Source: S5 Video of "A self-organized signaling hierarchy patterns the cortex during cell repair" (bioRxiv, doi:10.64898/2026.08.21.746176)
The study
The authors use a laser to wound the surface of living Xenopus laevis (frog) oocytes, film the repair by confocal microscopy, and measure where and when Rho GTPase activity and related proteins appear. They use custom software that averages fluorescence at equal distances from a path traced around the wound.

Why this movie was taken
It is part of the description of actin-regulating proteins in control cells. Left: the oocyte surface, with cortactin (eGFP-cortactin, cyan), a protein that binds and stabilizes Arp2/3 actin branches, and active, GTP-bound Cdc42 ("Cdc42-T", mCh-wGBD probe, red). Right: the spatially averaged, normalized intensity of both signals from the same cell, in the same colours; 0 on the x-axis is the wound center and negative values are distances from it in microns. Each frame is an average projection of five optical planes 1 µm apart, 6.7 s apart, for about 2 min; the clock is printed under the graph. The exact moment of wounding relative to that clock is not stated. Scale bar: not given in this caption; 20 µm in the paper's figures.

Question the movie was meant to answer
Where and when do cortactin and active Cdc42 signals change after wounding, and how do their positions compare over time?

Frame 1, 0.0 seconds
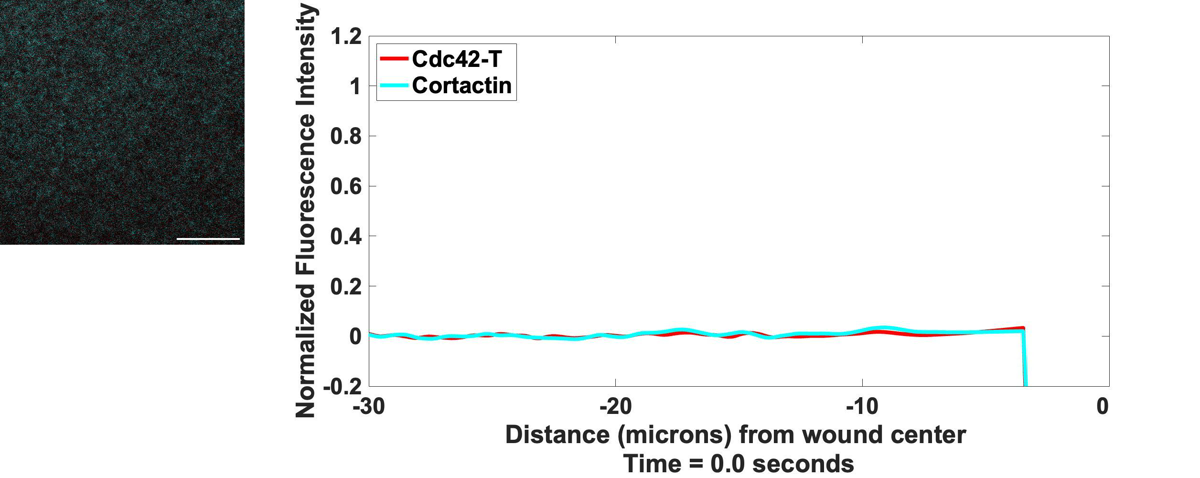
The Xenopus oocyte is a single giant cell whose plasma membrane rests on a thin actin cortex. In earlier work on this cell, a laser hole lets calcium flood in, membrane compartments patch the breach, and within tens of seconds Rho and Cdc42 become active in concentric zones around it, Rho inside and Cdc42 outside. These zones direct actin and myosin-2 into a ring that closes inward. GTP-bound Cdc42, reported here by the wGBD probe, can switch on N-WASP and so the Arp2/3 complex, which grows branched actin. Cortactin binds and stabilizes those branches, so its position hints at where branched actin is being kept. The experiment asks whether cortactin gathers with active Cdc42, or at a different place or time.

At clock zero the cortex appears to be at rest and probably not yet wounded: no hole or ring interrupts it, and cortactin forms a fine, diffuse speckle, as expected of a thin resting actin network. Active Cdc42 is faint and unpatterned. Both profiles stay near zero from 30 to about 3.5 µm from the future wound center, but because they are normalized, this means no local enrichment rather than no protein. The sharp drop there marks the end of the measured region, not a loss of signal.

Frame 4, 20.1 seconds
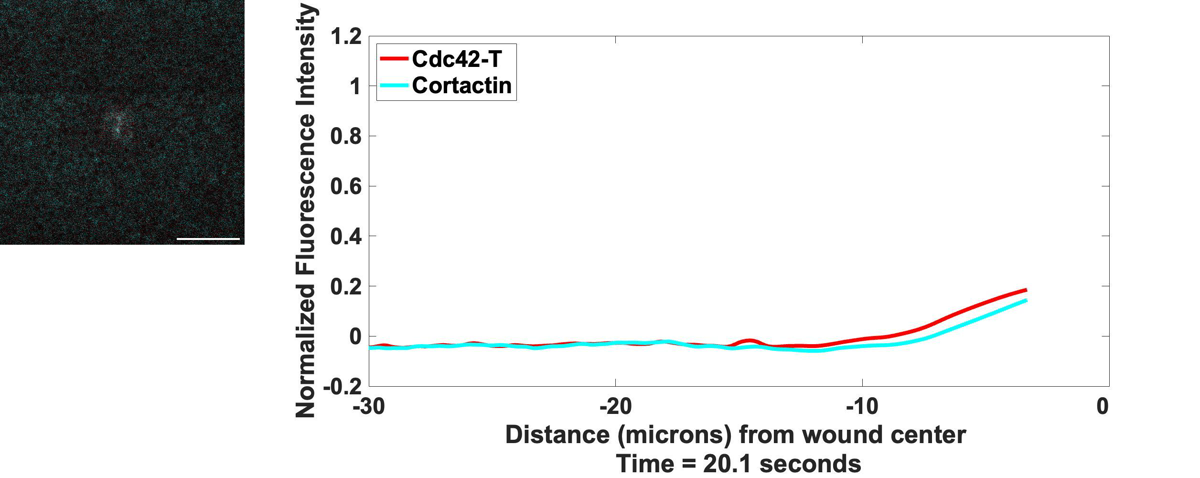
The oocyte has now been wounded. The cortex stays uniform through 13.4 seconds, supporting the earlier view that it began intact, and by 20.1 seconds a small patch about 9 µm across has appeared, so the hit falls in that last interval. Both probes rise there together: from baseline beyond about 10 µm, they climb inward to about 0.19 for active Cdc42 and 0.14 for cortactin at the innermost measured point.

This patch is not yet a repair zone, because both signals peak in the middle, overlap, and form no ring. In earlier work on these oocytes, Rho GTPase zones take tens of seconds to become distinct, so this early signal probably includes laser-damaged material that fluoresces in both channels, or membrane and cytoplasm piling into the hole as calcium enters. Early Cdc42 activation is possible, but the slightly higher, wider Cdc42 profile is too small a difference to show that it precedes cortactin.

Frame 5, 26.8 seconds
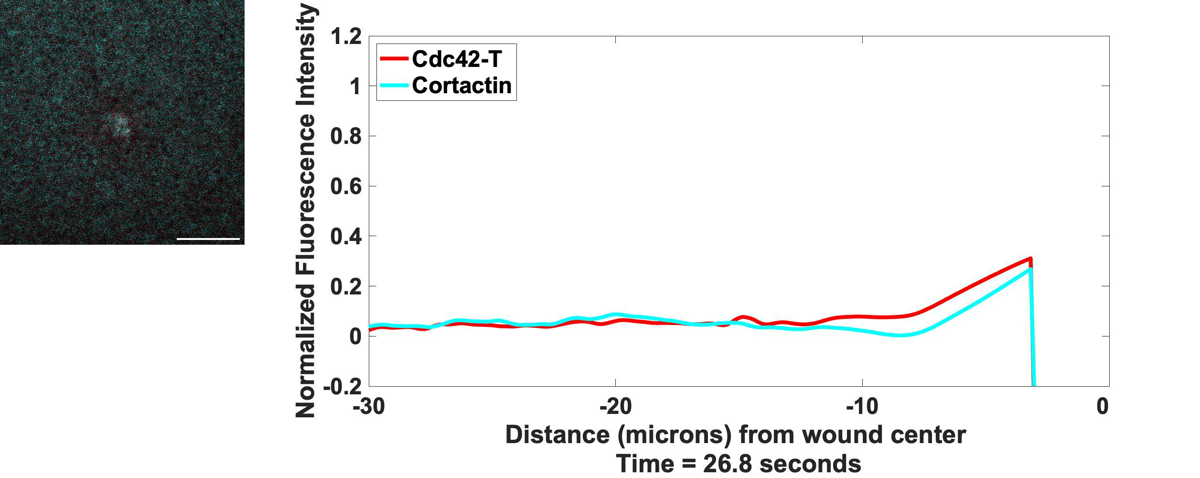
Active Cdc42 and cortactin are beginning to part ways around the wound. About 8 to 11 µm from the center, active Cdc42 now forms a low shoulder near 0.08, above its distant level of about 0.04, while cortactin dips to about 0, below its own distant level of 0.05. The cortex there shows a faint Cdc42-rich, cortactin-poor halo around the central patch. This may be the first trace of a Cdc42 zone, with GTP loading starting before cortactin gathers. The cortactin dip could mean that resting cortical actin near the hole has been damaged or is disassembling, or that the surface has bent slightly out of the imaged planes. The gap has roughly doubled since 20.1 seconds but is still small, so it needs to persist.

The central patch still contains both probes. Its rise to about 0.31 and 0.27 shows little new recruitment, because the patch is hardly brighter relative to the cortex around it. The whole field was dim in the wounding frame, with a sharp edge along one scan line, and has now recovered to slightly above its level before wounding, so the jump of nearly 0.1 in both baselines is mostly an imaging interruption.

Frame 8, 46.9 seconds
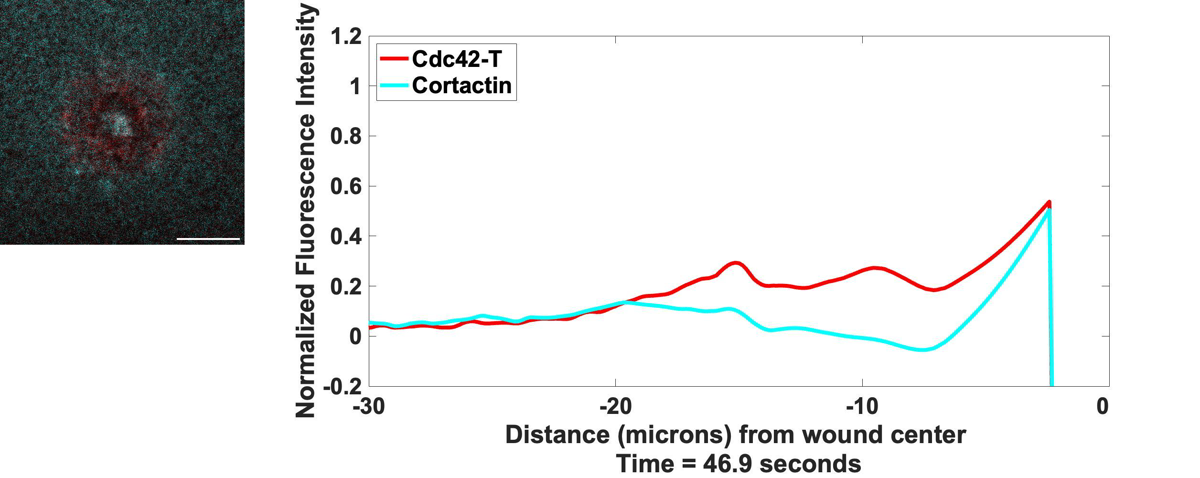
Active Cdc42 has now built a clear zone around the wound while cortactin has not, so the faint halo seen at 26.8 seconds was real. At about 10 µm from the center, active Cdc42 climbs steadily from 0.08 to about 0.27. A second band has appeared farther out, with a peak of 0.29 near 15 µm, mostly gained in the last 6.7 seconds, and a dip to about 0.20 separates it from the inner one. Activation has therefore probably started anew at the outer radius rather than simply spreading from the halo. GTP loading here is probably driven by calcium-triggered exchange factors and local positive feedback.

Cortactin falls to about −0.05 near 7 to 8 µm, inside these bands, consistent with loss of resting actin or a bent surface. Only at 15 to 20 µm does it rise slightly, to about 0.1, perhaps its first gathering at the outer edge of the Cdc42 zone. This lag fits branched actin being built after Cdc42 activation, but does not prove it.

The central patch brightens by about half in both signals by 40.2 seconds, then levels off. Distant baselines stay flat, so here material is probably accumulating; the larger rise at the end of the curves comes partly from measuring closer to the center.

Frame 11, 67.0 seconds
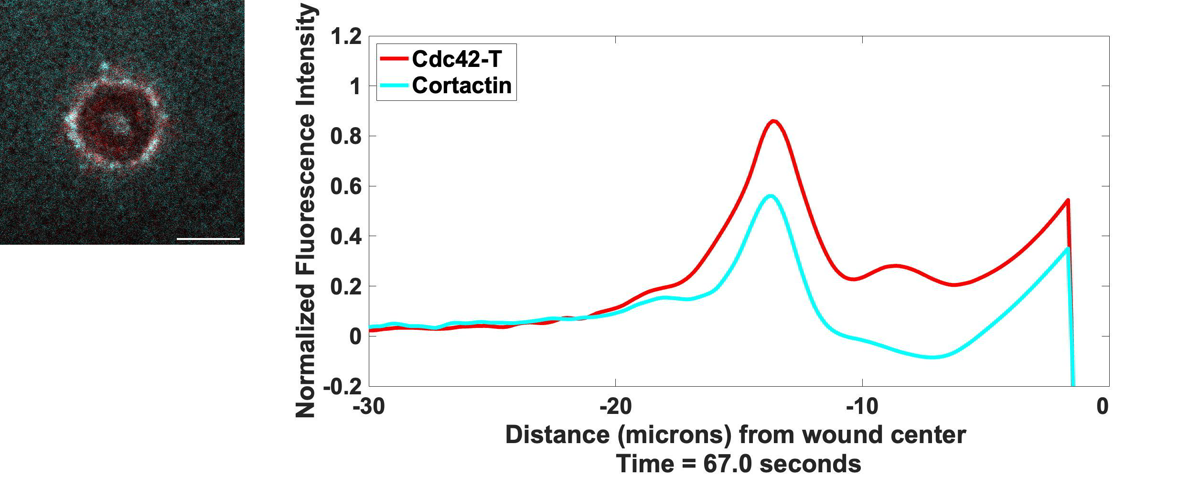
Active Cdc42 has built a sharp ring at the outer part of its earlier halo, and cortactin has joined it. In this outer zone, active Cdc42 rises steadily from 0.29 to 0.86, with gains shrinking slightly, while cortactin climbs from 0.10 to 0.56 in growing steps. This is what a Cdc42, N-WASP, Arp2/3 sequence would produce, with cortactin binding new branches, although actin is not imaged here.

Cortactin's peak first lies about 0.3 µm outside that of active Cdc42, at 53.6 and 60.3 seconds, which supports a first gathering toward the ring's outer edge, although loss of cortactin inside the ring would also push its peak slightly outward. By 67.0 seconds the offset is only about 0.1 µm, and a low cortactin shelf remains farther out.

After 53.6 seconds, both peaks move inward from about 15 to 13.6 or 13.7 µm, roughly 0.1 µm/s, so closure has probably begun, by contraction or by new activation at the inner edge.

The halo's inner part has not been drawn into the ring: active Cdc42 holds near 0.28 at 9 µm while cortactin stays below baseline, so Cdc42 signal alone does not predict cortactin gathering. Cortactin also falls in the central patch, suggesting early material is dispersing.

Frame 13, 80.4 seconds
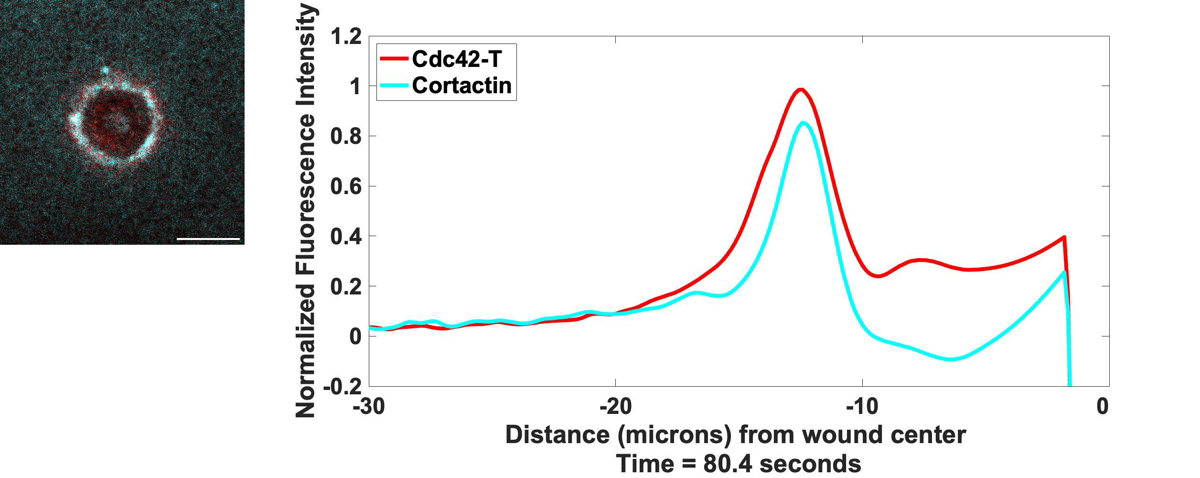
The oocyte is now closing its wound while cortactin fills in the Cdc42 zone. Peak active Cdc42 rises from 0.86 to about 0.98 in shrinking steps, so activation is probably nearing a plateau, while cortactin gains a steady 0.15 or so per step, from 0.56 to 0.85. Its beads merge into a more continuous band, as expected if branched actin keeps building once Cdc42 is active.

Cortactin crosses the Cdc42 peak in this interval. It moves inward from 13.7 to 12.4 µm, still about 0.1 µm/s, while active Cdc42 moves from 13.6 to 12.5 µm, about 0.08 µm/s, so the small outward offset of cortactin becomes a small inward one of about 0.1 µm. A cortactin clump just outside the ring moves about 1.6 µm inward and one within it about 1 µm, which favours contraction or cortical flow over purely new activation at the inner edge, though local turnover may contribute.

Active Cdc42 extends farther outward than cortactin, with a shoulder near 14 µm, so cortactin is concentrated in only part of the Cdc42 zone. Inside, the Cdc42 plateau moves inward without cortactin, and the central patch keeps fading.

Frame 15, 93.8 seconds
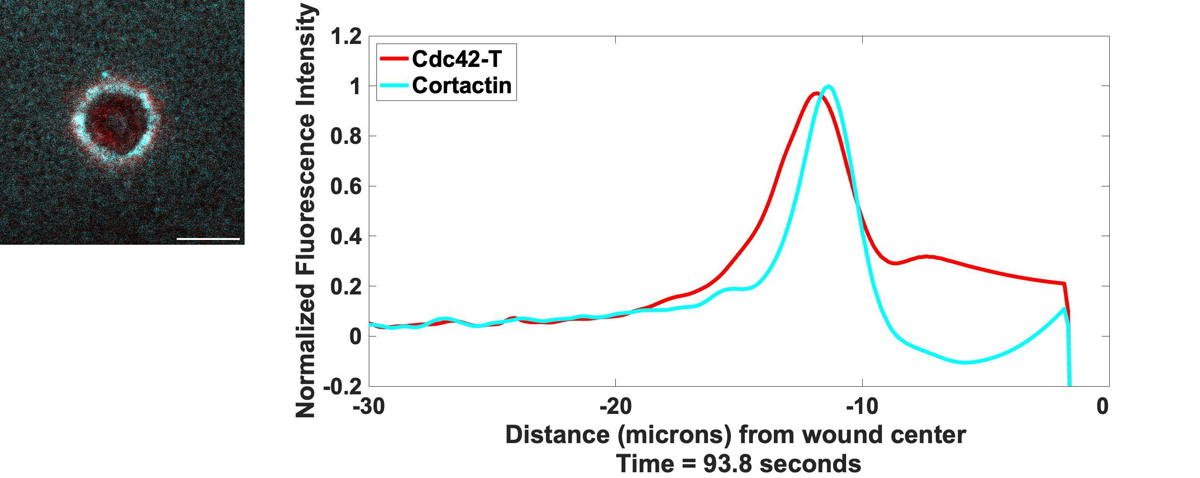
Cortactin is now settling on the inner side of the Cdc42 zone as the oocyte keeps closing its wound, and the Cdc42 zone is already slowing. From a lead of only about 0.1 µm at 80.4 seconds, cortactin leads inward by 0.3 µm and then by nearly 0.5 µm. Its peak reaches 11.4 µm, moving at about 0.07 µm/s, while active Cdc42 reaches only 11.9 µm at about 0.05 µm/s, roughly half its speed when closure began. Probably contraction or cortical flow carries branched actin inward faster than the Cdc42 zone shifts, though added recruitment at the zone's inner half would look similar. The clump outside the ring draws inward at about 0.09 µm/s, faster than the Cdc42 peak, supporting flow.

Active Cdc42 has plateaued near 1.0, so GTP loading and inactivation are probably close to balance. Cortactin still rises, from 0.85 to 1.0, but at half its earlier pace. Its peak now passes that of Cdc42, which, given normalization, does not mean more cortactin molecules.

The central patch fades steadily in both signals, while the inner Cdc42 plateau near 0.3 remains free of cortactin enrichment.

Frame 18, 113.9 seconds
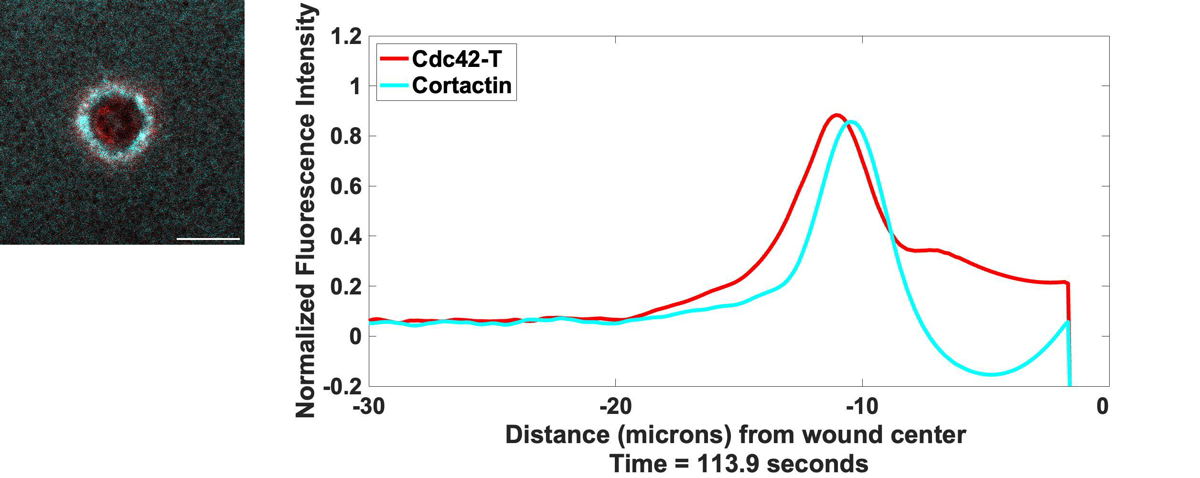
The oocyte is still closing its wound, now slowly, and both signals have slipped below their maxima. Cortactin's peak moves from 11.4 to 10.4 µm, about 0.05 µm/s, and active Cdc42's from 11.9 to about 11.0, about 0.04 µm/s. Cortactin has therefore slowed to near the pace that the Cdc42 zone already had.

Cortactin's lead inward grows to about 0.65 µm by 100.5 seconds and then holds near 0.6, so its inner position is now well supported. Its peak falls from 1.0 to 0.86 as the band widens from about 2.6 to 3.2 µm, on both flanks. Summed around the ring, cortactin falls only about 10%, so spreading explains part of the drop and loss the rest. A less even ring may also broaden the average. Active Cdc42 declines steadily from 0.97 to 0.88 with little widening, about 15% in sum, suggesting inactivation now slightly exceeds GTP loading. The steady distant baselines argue against simple bleaching.

The outer cortactin clump keeps moving inward at about 0.1 µm/s, nearly reaches the ring and fades, by dispersing or joining it. Inside, cortactin drops further, to −0.15, while active Cdc42 stays near 0.34 and becomes patchy, concentrated along one side. GTP-Cdc42 signal still does not suffice for cortactin enrichment.

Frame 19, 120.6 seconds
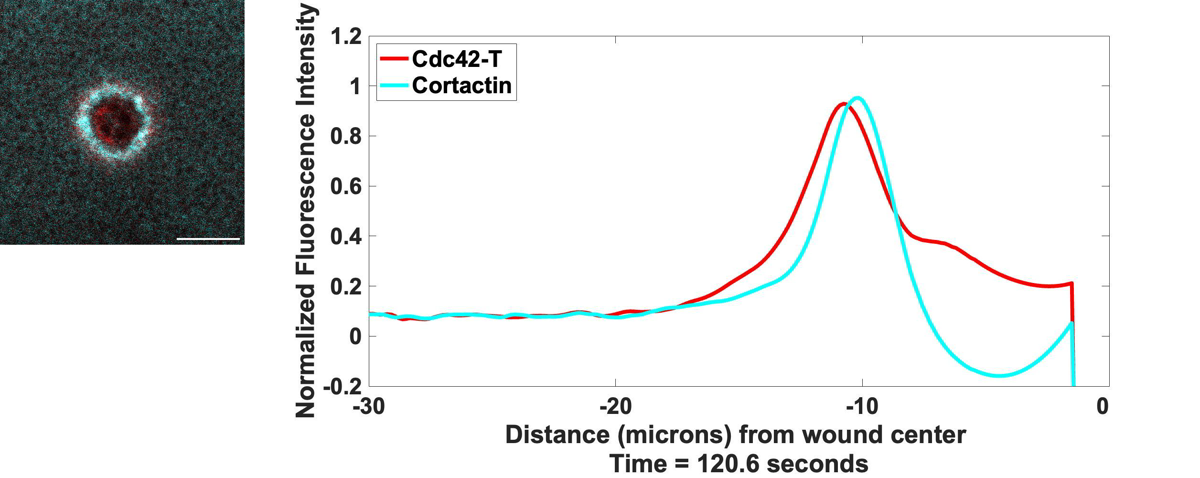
The oocyte keeps drawing its wound closed at the slow pace, and the two zones keep their order: active Cdc42's peak moves from 11.0 to about 10.8 µm and cortactin's from 10.4 to about 10.2 µm, leaving cortactin between 0.5 and 0.6 µm ahead.

The decline in both signals pauses. Cortactin rebounds from 0.86 to 0.95 and active Cdc42 from 0.88 to 0.93. Because the whole field brightens and both distant baselines rise by about 0.02 to 0.03, the real gain is only about 0.06 for cortactin and 0.02 for Cdc42, more like fluctuation around a plateau.

The outer flank of the Cdc42 zone moves inward with its peak, from 13.1 to 12.7 µm at half height, so the zone is shifting rather than only growing inward. In earlier oocyte work, GTPase activity was favoured at the leading edge and lost at the trailing edge, and wounds closed, more slowly, even with myosin inhibited (PMC9497110), so a signalling treadmill may add to flow here. The interior stays cortactin-poor despite its patchy Cdc42 signal.

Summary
The frog oocyte repairs a surface wound by switching on Cdc42 around it. From earlier work, active Cdc42 can drive N-WASP and Arp2/3 to build branched actin, which cortactin stabilizes. The cortex was uniform through 13.4 seconds, and the wound appeared by 20.1 seconds as a central patch carrying both probes, probably partly damaged or piled-up material. A faint active-Cdc42 halo appeared at 26.8 seconds, and by 46.9 seconds a second, outer band had formed near 15 µm. That outer band became the repair ring, while the inner halo persisted. By 67.0 seconds active Cdc42 peaked near 13.6 µm from the center, and cortactin had gathered at nearly the same radius. Closure began at about 0.1 µm/s and slowed gradually, active Cdc42 falling to about 0.05 µm/s between 80.4 and 93.8 seconds and cortactin following. Cortactin filled in later than Cdc42, first slightly outside it, crossed its peak between 73.7 and 80.4 seconds, reached its own maximum near 93.8 seconds and settled slightly inward. At 120.6 seconds both signals were near plateau, with peaks at about 10.8 µm (Cdc42) and 10.2 µm (cortactin), and the ring was still open.

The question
The movie answers it clearly for this cell, but only partly in general, because it is one oocyte, sampled every 6.7 seconds, and ends before closure. Active Cdc42 rises first, weakly at 26.8 seconds and clearly by 46.9 seconds, when cortactin is barely raised at the ring. At 53.6 and 60.3 seconds cortactin peaks about 0.3 µm outside Cdc42, and at 67.0 seconds the peaks nearly coincide, with Cdc42 at 0.86 and cortactin at 0.56. From 93.8 to 120.6 seconds, cortactin forms a narrower band whose peak lies about 0.5 to 0.65 µm inside the Cdc42 peak, while active Cdc42 extends farther both outward and inward. Separate normalization prevents comparing amounts, and order alone does not show that Cdc42 recruits cortactin.

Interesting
1. Active Cdc42 signal persists inside the ring (about 0.3 to 0.4) without cortactin enrichment and ends as patches along one side. Patching membrane may carry GTP-Cdc42 but lack N-WASP or Arp2/3, or the probe may accumulate nonspecifically. The pattern is certain here but not general: with active Cdc42 also followed in the paper's Toca-1 and cofilin movies, the interior signal fades to about 0.1 or stays near or below zero during most of closure. Test with a probe mutant unable to bind Cdc42, a membrane marker, and N-WASP and Arp2/3 imaging.

2. Cortactin's offset reverses from slightly outward to inward, so a fixed channel misalignment cannot explain it. Flow may carry branched actin through the more slowly moving Cdc42 zone, as the clump moving in from outside suggests, or cortactin may be recruited at its inner half. Cofilin and p190 come to lead Cdc42 inward by about 0.7 µm in companion movies, so the inner position is not special to cortactin. I am fairly confident of the inward offset, less of the small outward one and of the mechanism. Photoactivate cortactin to follow its movement and turnover, with and without myosin-2 inhibition.

3. Cortactin inside the ring falls below baseline and deepens to about −0.16, with a displayed signal less than half its level before wounding, suggesting that resting cortex is lost or swept into the ring. Confidence is moderate, since a bent surface could contribute, although Cdc42 signal does not fall there. Image actin and membrane together in deeper z-stacks.

